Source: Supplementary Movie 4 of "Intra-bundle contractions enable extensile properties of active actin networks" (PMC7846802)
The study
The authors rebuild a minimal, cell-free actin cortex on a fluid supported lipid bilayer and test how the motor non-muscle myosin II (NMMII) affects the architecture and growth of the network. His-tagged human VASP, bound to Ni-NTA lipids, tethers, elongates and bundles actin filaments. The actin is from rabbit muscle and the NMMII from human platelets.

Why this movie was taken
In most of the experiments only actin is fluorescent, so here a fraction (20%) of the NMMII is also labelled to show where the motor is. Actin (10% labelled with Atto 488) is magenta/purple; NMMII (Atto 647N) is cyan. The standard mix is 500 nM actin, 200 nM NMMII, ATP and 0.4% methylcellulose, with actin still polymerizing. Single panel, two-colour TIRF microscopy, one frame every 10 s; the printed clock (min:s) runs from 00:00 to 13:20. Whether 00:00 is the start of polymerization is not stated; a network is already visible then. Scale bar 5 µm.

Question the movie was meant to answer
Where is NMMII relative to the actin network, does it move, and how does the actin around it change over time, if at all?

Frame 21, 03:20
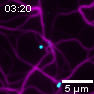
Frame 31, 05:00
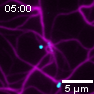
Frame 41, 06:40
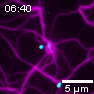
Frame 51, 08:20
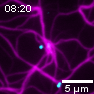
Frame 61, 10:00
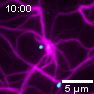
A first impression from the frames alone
Actin condenses into a dense mass around one small, lasting NMMII patch while the incoming bundles do not visibly shorten. Seen: joined bundles become a small loop (03:20), a thick-rimmed ring (about 06:00-06:40), then a filled mass that broadens to 13:20. Thick bundles outside keep their courses and brighten far less. Known: contractile actomyosin usually gathers actin by reeling in its surroundings, and VASP elongates and bundles filaments. Inference: a loaded motor crosslink may seed a site where growing filaments are captured and retained, so actin builds up locally without network-wide contraction. Sliding inside bundles would be invisible here.

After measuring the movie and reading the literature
Actin cluster swells at a myosin patch
In a cell-free actin sheet, actin piles up into a dense clump at the one network site in view that holds a lasting myosin patch, while the nearby actin cables stay in place, and the paper already prints and explains this same sequence.

What cannot be tested comes first. The source of the added actin, its mechanism and the need for the motor cannot be tested on this movie, and it holds one event: 1 of 1 lasting network-bound NMMII patches.

The event is real. A kinked actin bundle beside a weak NMMII patch touches its neighbour at frames 20-21, closes a loop, thickens into a ring by frames 33-41, is filled by about frames 53-61 and keeps broadening. Actin in a 1-um disc there rises 3.4-fold while the field rises 1.8-fold, a lower limit because the core saturates. Drift, focus and bleed-through do not explain it.

The surroundings are not visibly reeled in. Nine landmarks shift inward by at most 0.08 um and four bundle courses keep their length, one straightening by 3%. Almost no pixel loses actin. Sliding inside a bundle would be invisible. The first description overstates two things. Outlying bundles brighten too, a median 1.4-fold and 2.3-fold for two faint ones, and the cluster holds a tenth of the field's gain. The patch gains signal and spots, and its centroid shifts 1.6 um.

By eye the process repeats in 2 of 5 other movies, S1 and S3, with unlabelled motor, and is not seen in motor-free S2. My measurements support this only partly. Final enrichment peaks at 3.5-4.7 times the field mean with motor and 2.3-2.7 without. But relative growth per disc barely separates S1 and S3 from S2, and enrichment falls over time in S1 and S3. An automatic loop count missed both reference loops and is discarded.

None of this is new. Supplementary Fig. 2 prints this field at 200-800 s with the loop and filled mass visible, and its caption describes motor localisation followed by swelling through monomer incorporation. The text says clusters expand rather than pull filaments inward. The paper also ran the test the first reader asked for: second-colour actin enters mainly around clusters. Barbed ends concentrate there only with NMMII, and fascin prevents clusters. Against a pure growth account, NMMII without free monomers still builds masses about 8 um wide, with pores and contraction, and the authors allow some buckling and transport. Nicking is their inference.

What is left is whether loop closure seeds clusters: two hand-picked examples, untested. The finding is confirmed, belongs to the paper, and scores low.

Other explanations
1. Capture and retention of growing filaments by a loaded motor crosslink, without severing (the first reader's idea; about 25% as a contributor). For: colocalisation, no reeling-in. Against: barbed ends concentrated in clusters; fascin control. Untested in this event.
2. Buckling and transport of existing filaments (about 35% as a partial contributor). For: the loop forms by rearrangement, the left bundle straightens 3%, sliding inside bundles is invisible, and NMMII gathers old actin when monomers are gone. Against: no depletion, fixed landmarks, total actin rising, two-colour result.
3. Motor-free overlap of bundles at a junction (about 10%). For: maximum excess fold per 1-um disc is 1.38-1.60 in motor-free S2 against 1.52 in S1 and 1.75-1.80 in S3, so this measure does not separate them; enrichment over the field falls in S1 (p99 5.0 to 3.5) and S3 (5.0 to 3.4) as well as S2 (2.7 to 2.1). Against: S4 reaches 2.28 and its enrichment rises (3.0 to 4.4); maximum final enrichment is 4.55 (S4), 3.53 (S1) and 3.5-4.7 (S3) against 2.3-2.7 (S2). Only 20% of motors are labelled, so no junction here is known to be motor-free.
4. Focus, drift, bleed-through or display scaling (under 3%); saturation only hides gain.

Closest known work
Nearest, opened: PMC7846802 (source). Same field, same claim, plus two-colour, barbed-end, fascin and no-monomer tests. Left as new: only wording for the loop stage.
PMC7175421 (opened, passages): myosin II filaments on bilayer-tethered actin; clusters arise in a contractile state at low ATP with myosin flow into clusters. Same kind of platform; there the clusters come from contraction, not swelling growth.
PMC9678364 (opened, passages): simulations and T cells; low treadmilling gives clusters, high treadmilling gives rings. Same competition of turnover and motor, but network-scale rings.
PMC3388086, PMC7616522 (search listing only, not opened): contraction in crosslinked active actin; protocol for bilayer-tethered cortices.

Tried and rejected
Reeling-in of the surroundings: not seen by landmarks and path lengths, which cannot see sliding inside bundles. Depletion around the mass: almost none. Bleed-through: rejected. Excess fold as a motor/no-motor discriminator: failed for S1 and S3 against S2, and relative enrichment fell in S1 and S3 (saturation contributes). Comparison of actin at the other NMMII dots: uninformative through overlap and the scale bar. Automatic loop filling count: failed its positive control, as it did not pick up the S4 loop or the S1 ring. Movies differ in start time, scale, display and saturation, so comparisons across them are indicative only. Five title-and-abstract searches found no earlier report of loop filling; that is a weak negative.

